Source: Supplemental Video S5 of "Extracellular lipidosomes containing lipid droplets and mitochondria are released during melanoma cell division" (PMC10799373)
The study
The authors work with FEMX-I cells, an aggressive human melanoma line derived from a lymph node metastasis. In culture these cells are bipolar or triangular, with extremities of different lengths. The authors use electron microscopy, confocal microscopy and live imaging to study the cells' lipid droplets and the material the cells may release.

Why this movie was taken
It is one of several live recordings made to follow cell shape and lipid droplets over time, including around cell division. The caption names FEMX-I cells with no genetic change or drug treatment, grown on fibronectin-coated glass. Single panel: grey is phase contrast; green is LipidSpot 488, a dye that accumulates in lipid droplets. Widefield microscope, 20x objective, 37 °C, 5% CO2. The printed clock (minutes, top right) runs from 0 to 124; with 63 frames this is about 2 min per frame. Scale bar 10 µm.

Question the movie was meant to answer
What happens to the cell's extremities and to the lipid droplet signal when a cell divides?

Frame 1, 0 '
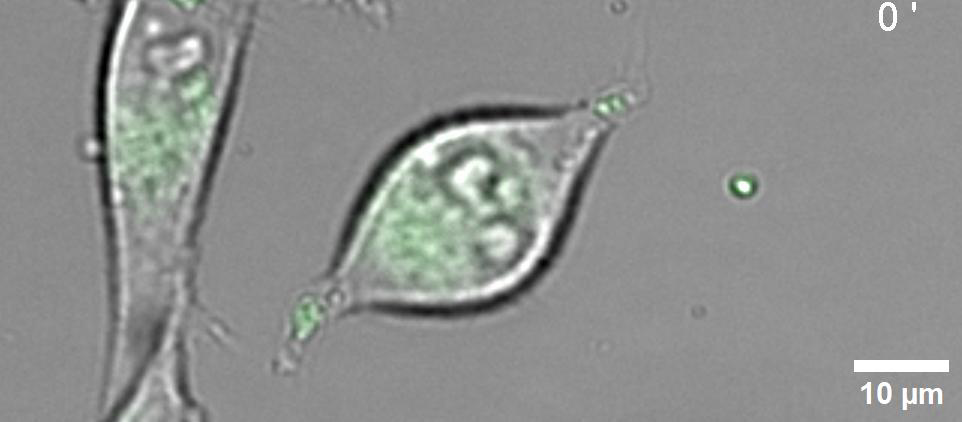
FEMX-I melanoma cells grip fibronectin through integrin adhesions, and actin and microtubules hold them in a stretched, bipolar shape with an extremity at each end. Their lipid droplets, which form at the ER, store neutral lipids under a phospholipid monolayer and travel along microtubules; LipidSpot reports where they gather, though a 20x widefield view cannot resolve most single droplets. At mitosis, adherent cells generally dismantle focal adhesions and stiffen their actin cortex to round up, often staying tethered by thin retraction fibres. The movie asks whether the extremities and their droplets are then withdrawn, inherited or left behind.

The central cell has not divided and is probably in late G2 or early prophase. Large phase-dense bodies, most likely nucleoli, remain within an apparently intact nucleus, while the plump, strongly refractile body suggests that rounding has begun, compared with its flatter, elongated neighbour. Droplet signal fills the cytoplasm on one side of the nucleus, perhaps around the centrosome, and is also concentrated in both narrow, knobbly extremities, so lipid already sits far from the cell body. A LipidSpot-positive particle lies free on the substrate; it could be material shed earlier or simply debris, as its origin was not recorded.

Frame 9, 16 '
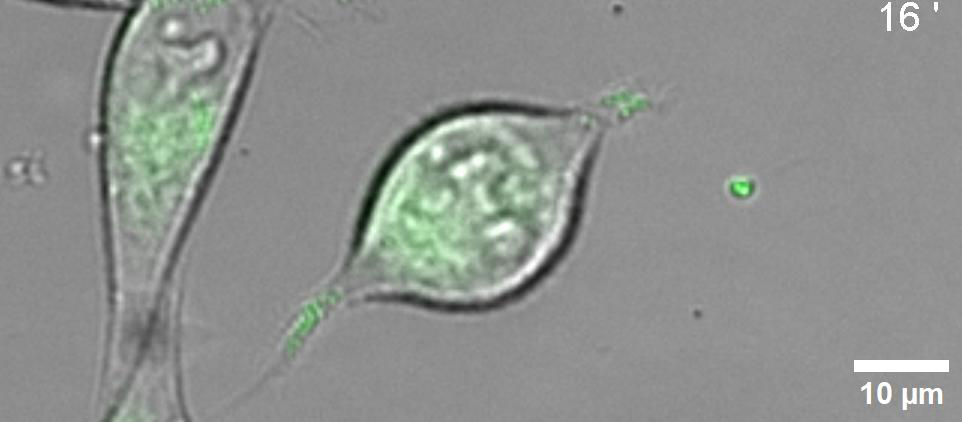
The cell is continuing to round up slowly while both extremities stay anchored, so the body is pulling away from its tips rather than reeling them in. Its margin has drawn inward, mostly on the side of the longer extremity, whose neck is now thinner and more stretched. This would fit rising cortical tension with loss of adhesion under the body while the tips keep their grip on fibronectin.

The tips remain active. Fine fibres splay and rearrange between frames, and by 14-16 min a long one reaches beyond the longer extremity's original end. That suggests filopodium-like protrusion, since a retraction fibre would mark ground the cell had already covered.

LipidSpot-positive material stays in both tips, with no clear return to the body. Total LipidSpot signal rises by about two thirds in 16 min, but by the same proportion in the flat neighbour that is not rounding, and the free particle brightens even more. The dye is therefore most simply still loading, and the rise is not evidence that the cell is making lipid. The presumed nucleoli look more broken up but persist, consistent with prophase before nuclear envelope breakdown.

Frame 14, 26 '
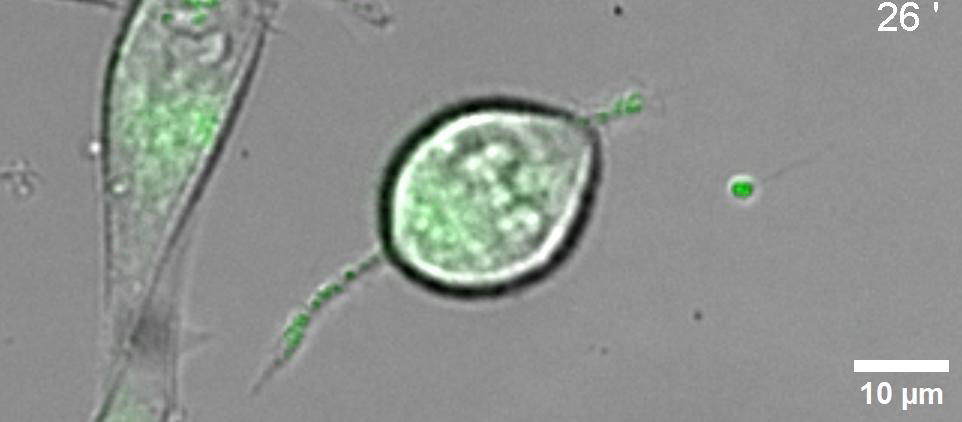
The cell has now rounded up, and its last step on the side of the longer extremity was abrupt. From 16 to 22 min the body drew in gradually, still tapering into that extremity; by 24 min the taper had merged into a smooth, strongly refractile contour, leaving only a thin, beaded tether. Probably the last adhesions under that shoulder gave way, letting myosin II cortical tension and internal pressure pull its cytoplasm in. The opposite shoulder is still slightly pointed.

Both tips keep their grip. LipidSpot-positive spots now line the longer tether, including a stretch the body has just vacated, so some lipid was trapped as the neck narrowed or moved out from the body; these frames cannot tell which. The long fibre at that tip shortened, supporting a dynamic protrusion.

The presumed nucleoli or condensing chromatin remain irregular clumps with no metaphase plate, so rounding precedes chromosome alignment. The body's droplet signal stays biased toward the longer extremity.

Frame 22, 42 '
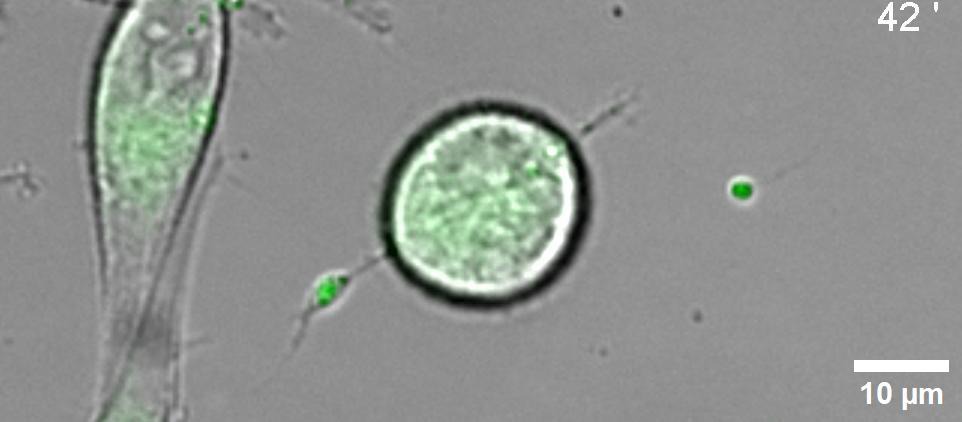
The cell reels in one extremity's contents while the other's stay outside. In the shorter tip, LipidSpot-positive material gathers into a compact lump, reaches the shoulder by 34 min, crosses into the body by 36 min, then breaks up into separate spots beneath the cortex. An anchored, nearly lipid-free fibre remains, so cytoplasm can be recovered without releasing every adhesion. Movement as one lump suggests bulk, tension-driven withdrawal, though dynein transport could contribute. My earlier view that the tips were not reeled in therefore no longer holds for this one.

In the longer extremity, the spots along the tether collect into one swelling by 32 min, which then stalls about 7 µm from the body. The thin neck may resist its passage, but it still looks connected.

The nuclear clumps disappear, the last rounded one between 36 and 40 min, and diffuse droplet signal spreads across the centre. This fits nucleolar disassembly and nuclear envelope breakdown, probably prometaphase; no metaphase plate is clear yet.

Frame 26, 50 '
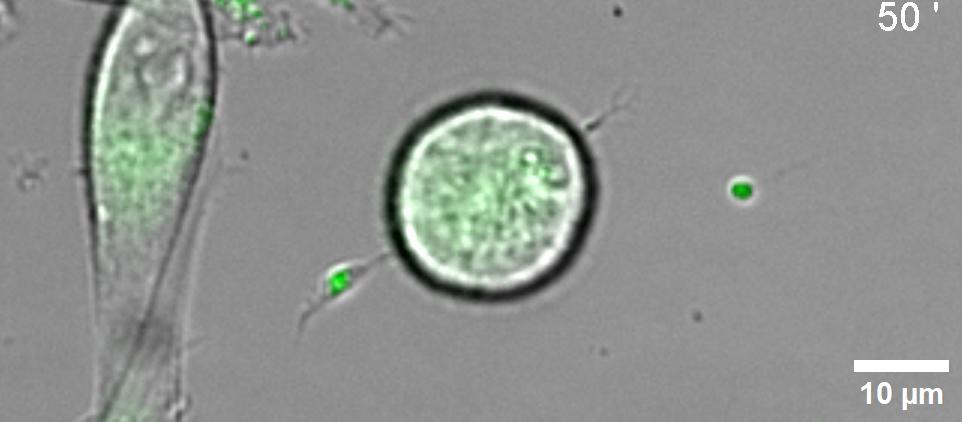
The cell is holding in mitosis, most likely prometaphase, while it slowly takes up the rest of its longer extremity. The LipidSpot-positive swelling I called stalled is in fact creeping inward: it moves about 1.5 µm and narrows its gap to the body from roughly 7 to 6 µm. Its distal fibre also shortens, so the outer grip is probably yielding as tension pulls on a still-connected tether. This is much slower than the shorter tip's recovery, perhaps because the neck is thin or the adhesions stronger.

The body becomes more nearly circular, as expected if cortical tension and internal pressure now act evenly around it. The droplets recovered from the shorter tip jostle with small refractile bodies, possibly vesicles, but stay clustered near their entry point instead of mixing through the cell. Elsewhere droplet signal remains diffuse. Streaks appear near the centre from 46 min and could be chromosomes or spindle-ordered cytoplasm, but they form no clear plate.

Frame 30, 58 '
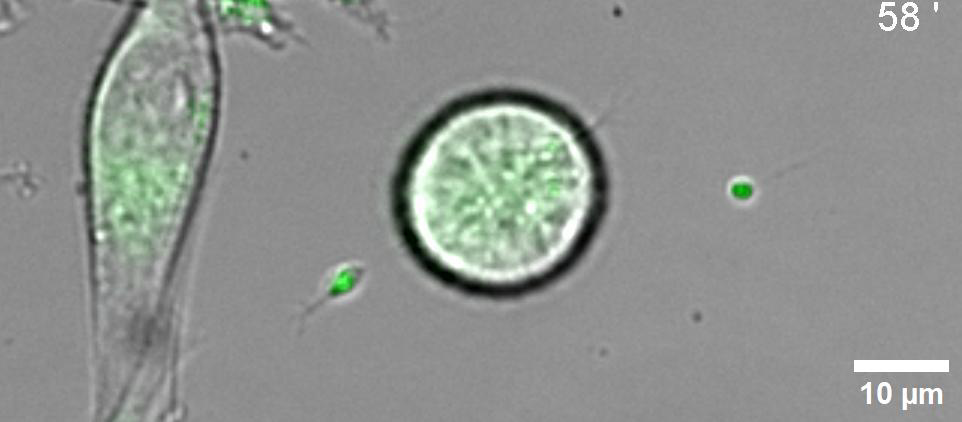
The dividing cell appears to lose the thick neck of its longer extremity, isolating a lipid-bearing fragment on the fibronectin. The neck still reaches the body at 54 min, but by 56 min the body has jumped about 1 µm away and the link is much fainter; by 58 min the fragment ends bluntly and only a barely detectable thread crosses the gap. This sudden recoil after slow creep suggests that the stretched neck drained and collapsed to something like a membrane tube or retraction fibre, instead of snapping cleanly. The distal fibre holds, so the neck failed, not the outer grip as I expected.

The fragment keeps its LipidSpot-positive material and no droplet shows in the thread, so those droplets are probably cut off from the body, although such a thread could keep the membranes continuous. The free particle, also bright and trailing a fibre, may have formed similarly.

The body closes over the shorter extremity's base, leaving a thin fibre, while its recovered droplets spread slightly beneath the nearby cortex. The wider droplet signal, about 60% on the longer extremity's side at 32 min, is now shared evenly between the two halves. The interior looks more radial, possibly spindle-ordered, but no definite plate shows.

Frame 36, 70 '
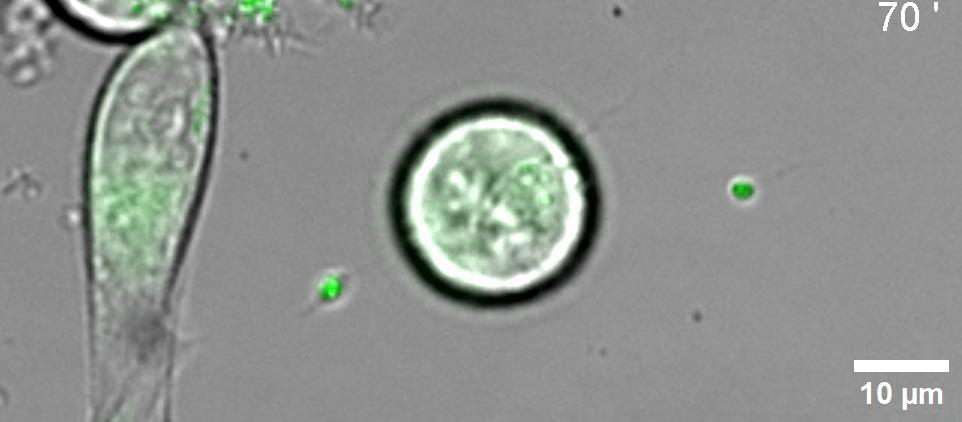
The cell is still in mitosis, and its lipid begins to sort into two polar masses while its outline stays round, with no elongation or furrow. LipidSpot signal spans the middle of the cell at 58 min, but from about 62 min it drains from a band across the centre, and by 70 min that band is about 25% dimmer than the masses either side, which lie on the line joining the former extremities. Refractile material gathers in the same band from 64 min. This fits a bipolar spindle already set along the former long axis, with chromosomes near its equator and droplet-bearing cytoplasm around its poles. In fly spermatocytes the ER, where droplets form, likewise concentrates around spindle poles in association with astral microtubules (PMC6713755). A thin dark arc at 70 min sets off the polar domain holding the droplets recovered from the shorter extremity; without a DNA label I would not call it a metaphase plate.

The abandoned fragment recoils about 1.7 µm away from the body by 62 min, then stops, growing more compact as its distal fibre shortens. This fits elastic recoil toward its own anchor as most of the pull was released. The thin thread to the body is clearest at 60-62 min and still discernible at 70 min, so complete separation is not yet shown. The fragment's LipidSpot signal stays with it.

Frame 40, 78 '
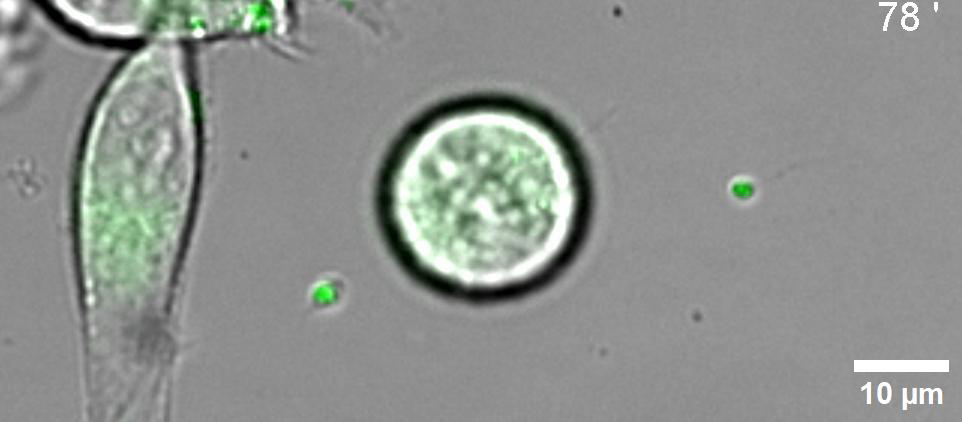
The cell remains in mitosis, round and without a furrow, while the layout of its probable spindle becomes clearer in its lipid. The lipid-poor band across the centre keeps the same orientation in every frame and deepens, to about a third dimmer than the two polar masses by 78 min. Within and around it the refractile bodies regroup from frame to frame: the dark arc is gone by 72 min, they briefly line up near the centre at 74 min, and by 78 min they form a finer mottle. A steady axis with restless contents fits a bipolar spindle whose chromosomes are still jostling about the equator, though vesicles or a changing focal plane could add to this texture. About 38 min after probable nuclear envelope breakdown, a continuing spindle checkpoint delay is plausible but unseen.

The droplets recovered from the shorter extremity stay in the polar mass on their entry side, so mitotic stirring has not mixed them through the cell. The body drifts about 1 µm away from that side, as expected of weak anchorage.

The abandoned fragment had not stopped for good: it creeps nearly 1 µm further outward and its distal fibre almost vanishes, suggesting residual tension or retraction toward its anchor. The thread to the body can still be made out at 74-76 min and is doubtful at 78 min. The fragment's LipidSpot signal persists.

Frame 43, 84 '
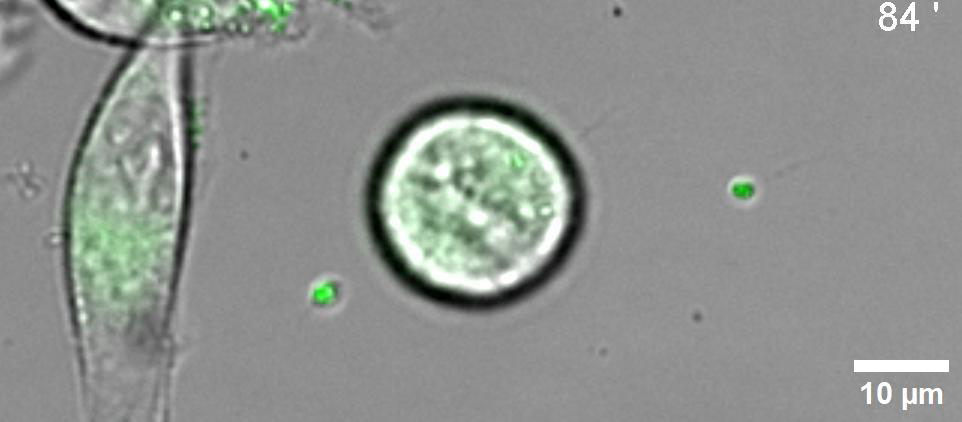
The cell is still in mitosis without a furrow, and its equator is becoming more ordered. From 82 min, refractile bodies and dark granules gather in an oblique band within the lipid-poor zone. It separates the droplets recovered from the shorter extremity and their polar mass from the matching mass on the side of the lost longer one, and it lies across the line joining the two former extremities. In HeLa cells on fibronectin, retraction fibres impose forces on the cortex, and Gαi1-LGN-NuMA with dynein directs the spindle toward cortex rich in these fibres (PMC4910015). With the axis now steady for about 20 min, this could be an aligning plate. Two frames are too few to be sure, as an earlier alignment dispersed and vesicles or a focus shift could look similar.

If division follows that axis, each daughter would inherit one similar polar mass, and one would also receive most of the recovered droplets. The body drifts about another 1 µm away from the shorter extremity's fibre. The abandoned fragment now holds its position and LipidSpot signal, so its residual tension is probably spent.

The flat neighbour has drawn in one flank by about 2 µm since 74 min, while a LipidSpot-positive cluster there holds its place and now lies just outside the edge. A non-dividing cell may therefore leave lipid behind as it retracts, although material lying beneath the cell could look the same.

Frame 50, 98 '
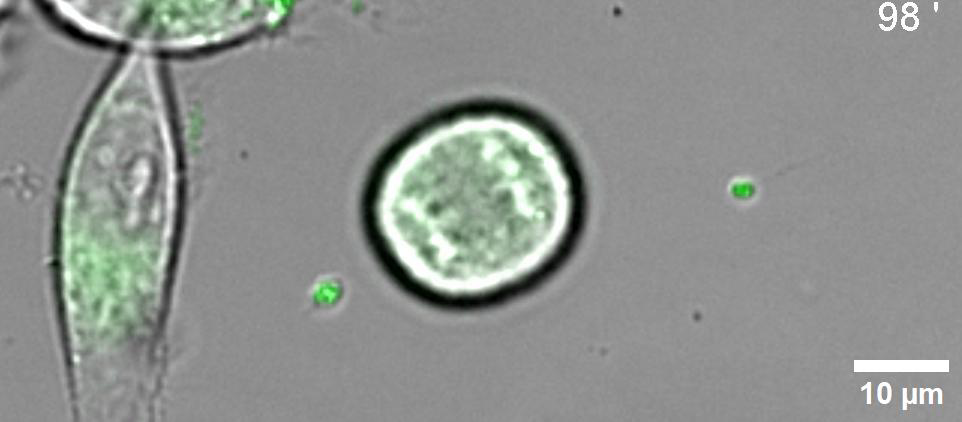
The cell has probably passed the spindle checkpoint and entered anaphase, pulling its sister chromatids apart along the line between its two former extremities. The oblique central band persists and is sharpest at 92 min. It broadens and loses its outline at 94 min, two groups lie about 7 µm apart by 96 min, and by 98 min two roughly parallel bands lie about 10 µm apart with a smooth zone between them. Such fast separation fits separase cutting cohesin, followed by kinetochore-microtubule shortening and spindle elongation. The band I called tentative at 84 min was therefore probably the metaphase plate, although without a DNA label some of its refractile material could be vesicles.

Until 92 min the LipidSpot signal stays in two polar masses, about half in each half of the cell, with the equator about 40% dimmer; by 98 min it has spread into the zone the chromosomes vacate and the difference is almost gone. Lipid was thus shared between the poles before the chromatids parted. A LipidSpot-positive droplet cluster stays beyond the band on the shorter extremity's side, positioned for inheritance by that daughter.

The body lengthens slightly along this axis and its equatorial flanks flatten, but no furrow has formed. The abandoned fragment keeps its place and its lipid.

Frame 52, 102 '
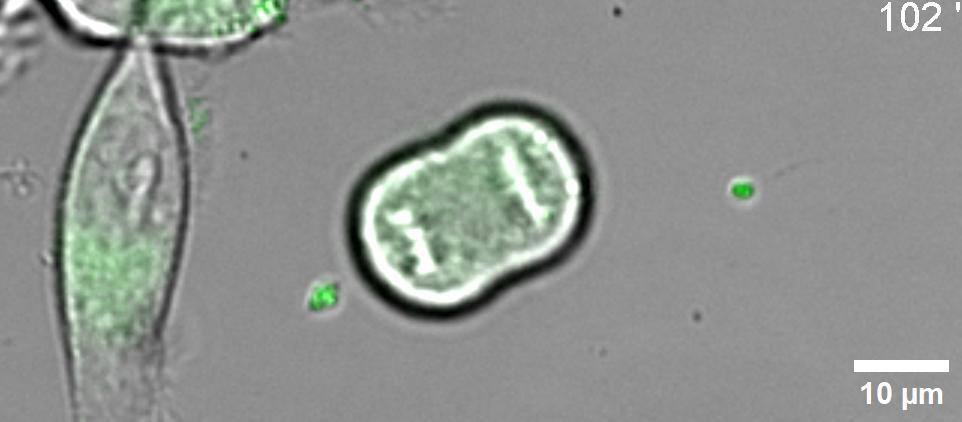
The cell has moved from anaphase into cytokinesis. At 100 min its equatorial flanks are flat, with the first slight dip on one side; by 102 min both sides curve inward, midway between the chromosome sets. In animal cells, centralspindlin on midzone microtubules activates Ect2 and RhoA, building an actomyosin ring there; that machinery is unlabelled here. The two bands move from about 10 to 13 µm apart while the body lengthens by about 3 µm, so anaphase B spindle elongation probably contributes. They become straighter and more continuous, which supports chromosomes over chance alignments of vesicles.

Diffuse LipidSpot signal fills both halves and the central zone alike, so droplet-bearing cytoplasm occupies the space between the chromosomes, although widefield blur adds out-of-focus signal. Small positive spots remain beyond the chromosomes on the shorter extremity's side, but the recovered cluster is harder to distinguish. The opposite pole extends toward the abandoned fragment without visibly rejoining it, and the fragment keeps its lipid.

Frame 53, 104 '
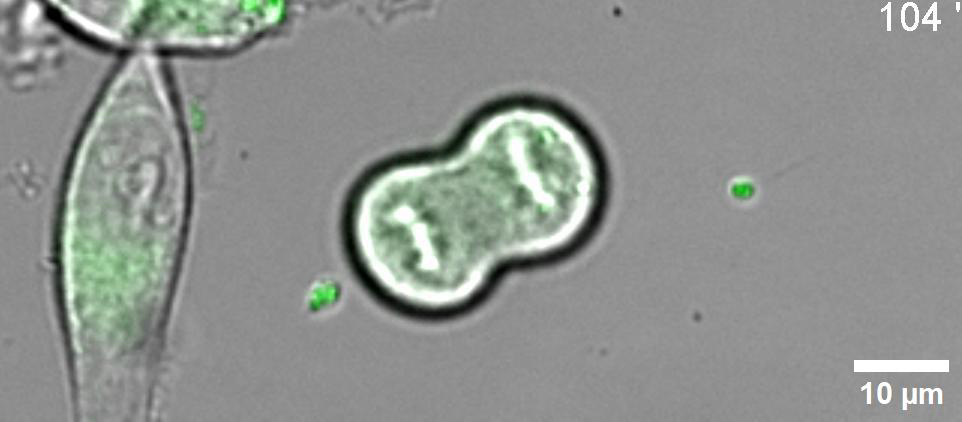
The cell is actively pinching itself in two. Its equator narrows from roughly 14 to 11.5 µm in 2 min, and the shallow dips become sharp notches on both flanks, still midway between the chromosome sets. This fits a probable RhoA-driven actomyosin ring contracting and pushing cytoplasm into the rounding daughters. The body also lengthens by about 2 µm, mostly at the pole on the shorter extremity's side, while the chromosome bands separate by only about 1 µm more. Furrow pressure and a softer polar cortex could therefore contribute to the elongation alongside the spindle.

A LipidSpot-positive group is clearer again between the chromosomes and that pole, with another spot beside the end of the band. Droplets recovered from the shorter extremity are probably among them and heading into that daughter, though their identity was not tracked continuously. Diffuse signal spans both daughters and the waist, so neither is without lipid. The abandoned fragment stays outside, its lipid unchanged.

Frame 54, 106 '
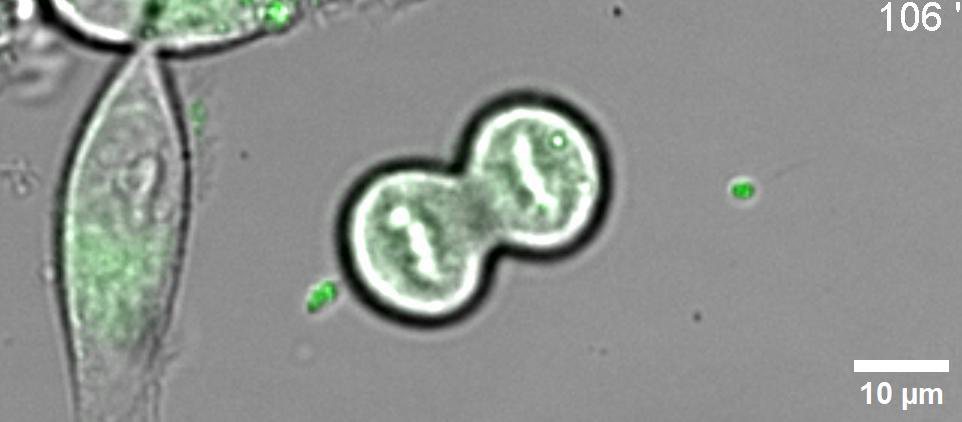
The contractile ring is closing faster than before, and the two daughters are becoming separate near-spheres joined by a short, broad bridge. The waist loses about 4 µm in 2 min, reaching roughly 7-8 µm, whereas the chromosome sets separate by barely 0.5 µm. Spindle elongation has therefore nearly finished, and ring contraction now does most of the reshaping. The cytoplasm in the waist turns darker and its LipidSpot signal fades, perhaps because the ring is compacting midzone microtubules and squeezing organelles and droplets out, although thinning at the waist would also dim a widefield signal.

In the daughter on the shorter extremity's side, the polar LipidSpot-positive group now looks like a ring around a refractile core. This could be a large droplet or a droplet-ringed vesicle, but a focus change could produce the same look. The spot at the end of the chromosome band persists. The other daughter's pole now almost touches the abandoned fragment, but they do not visibly fuse and the fragment keeps its lipid.

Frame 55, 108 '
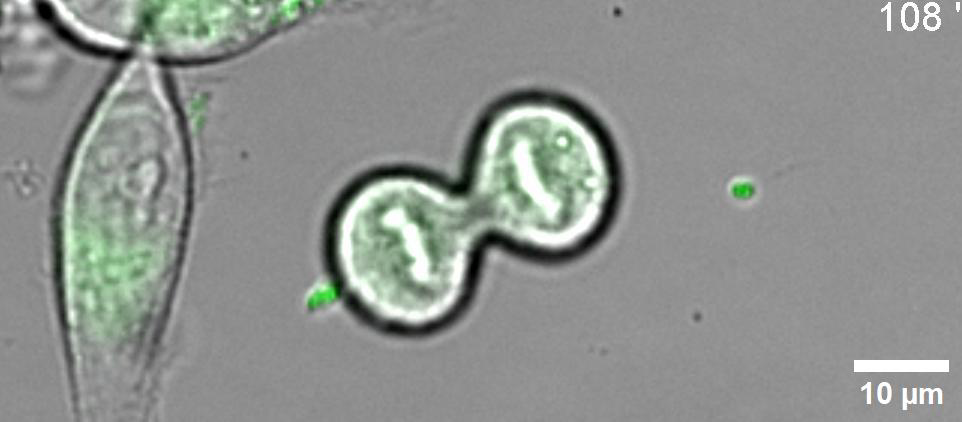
The two daughters are pushing apart as the contractile ring keeps closing, at about the same pace as before: the bridge loses roughly another 3-4 µm, leaving about 4-5 µm. Each outer pole advances by about 1 µm or slightly more, while the chromosome sets separate by only about half a micrometre in total, so they now sit a little nearer the bridge within each daughter. This supports displaced cytoplasm, and possibly renewed polar spreading, as the main source of lengthening. Dark streaks converge on the bridge, probably midzone microtubules being bundled toward a future midbody, and little LipidSpot signal remains there.

The ringed droplet group persists in the daughter on the shorter extremity's side, so a transient focus effect is less likely; the spot at its band's end is less distinct.

The other daughter's pole now reaches the abandoned fragment, which has not moved. The daughter's edge appears interrupted there, but overlap, contact and fusion cannot be separated at this resolution, and no lipid visibly enters.

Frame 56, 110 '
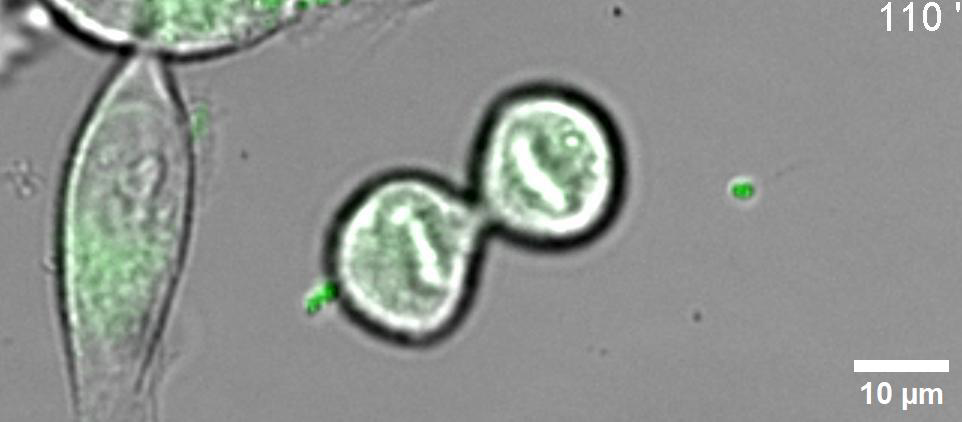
The contractile ring has nearly finished closing, leaving the daughters joined by a narrow neck. The bridge shrinks from about 4-5 to roughly 2 µm, and its dark streaks are no longer distinct, as expected if the ring has compacted the midzone microtubules into a probable early midbody. Abscission normally comes later through ESCRT-III, and these frames cannot show whether the cytoplasm is still connected. The daughter beside the abandoned fragment still tapers into the bridge, while its sister is already rounder there.

The chromosome sets are no longer moving apart: they stay about 15 µm from each other, the tapered daughter's set sits slightly nearer the bridge, and its sister's tilts. Anaphase B is therefore probably over, and cortical forces now turn the daughters slightly against each other.

The ringed LipidSpot-positive group persists on the shorter extremity's side. The fragment stays at the other daughter's edge, perhaps more lobed, with its lipid and no clear uptake.

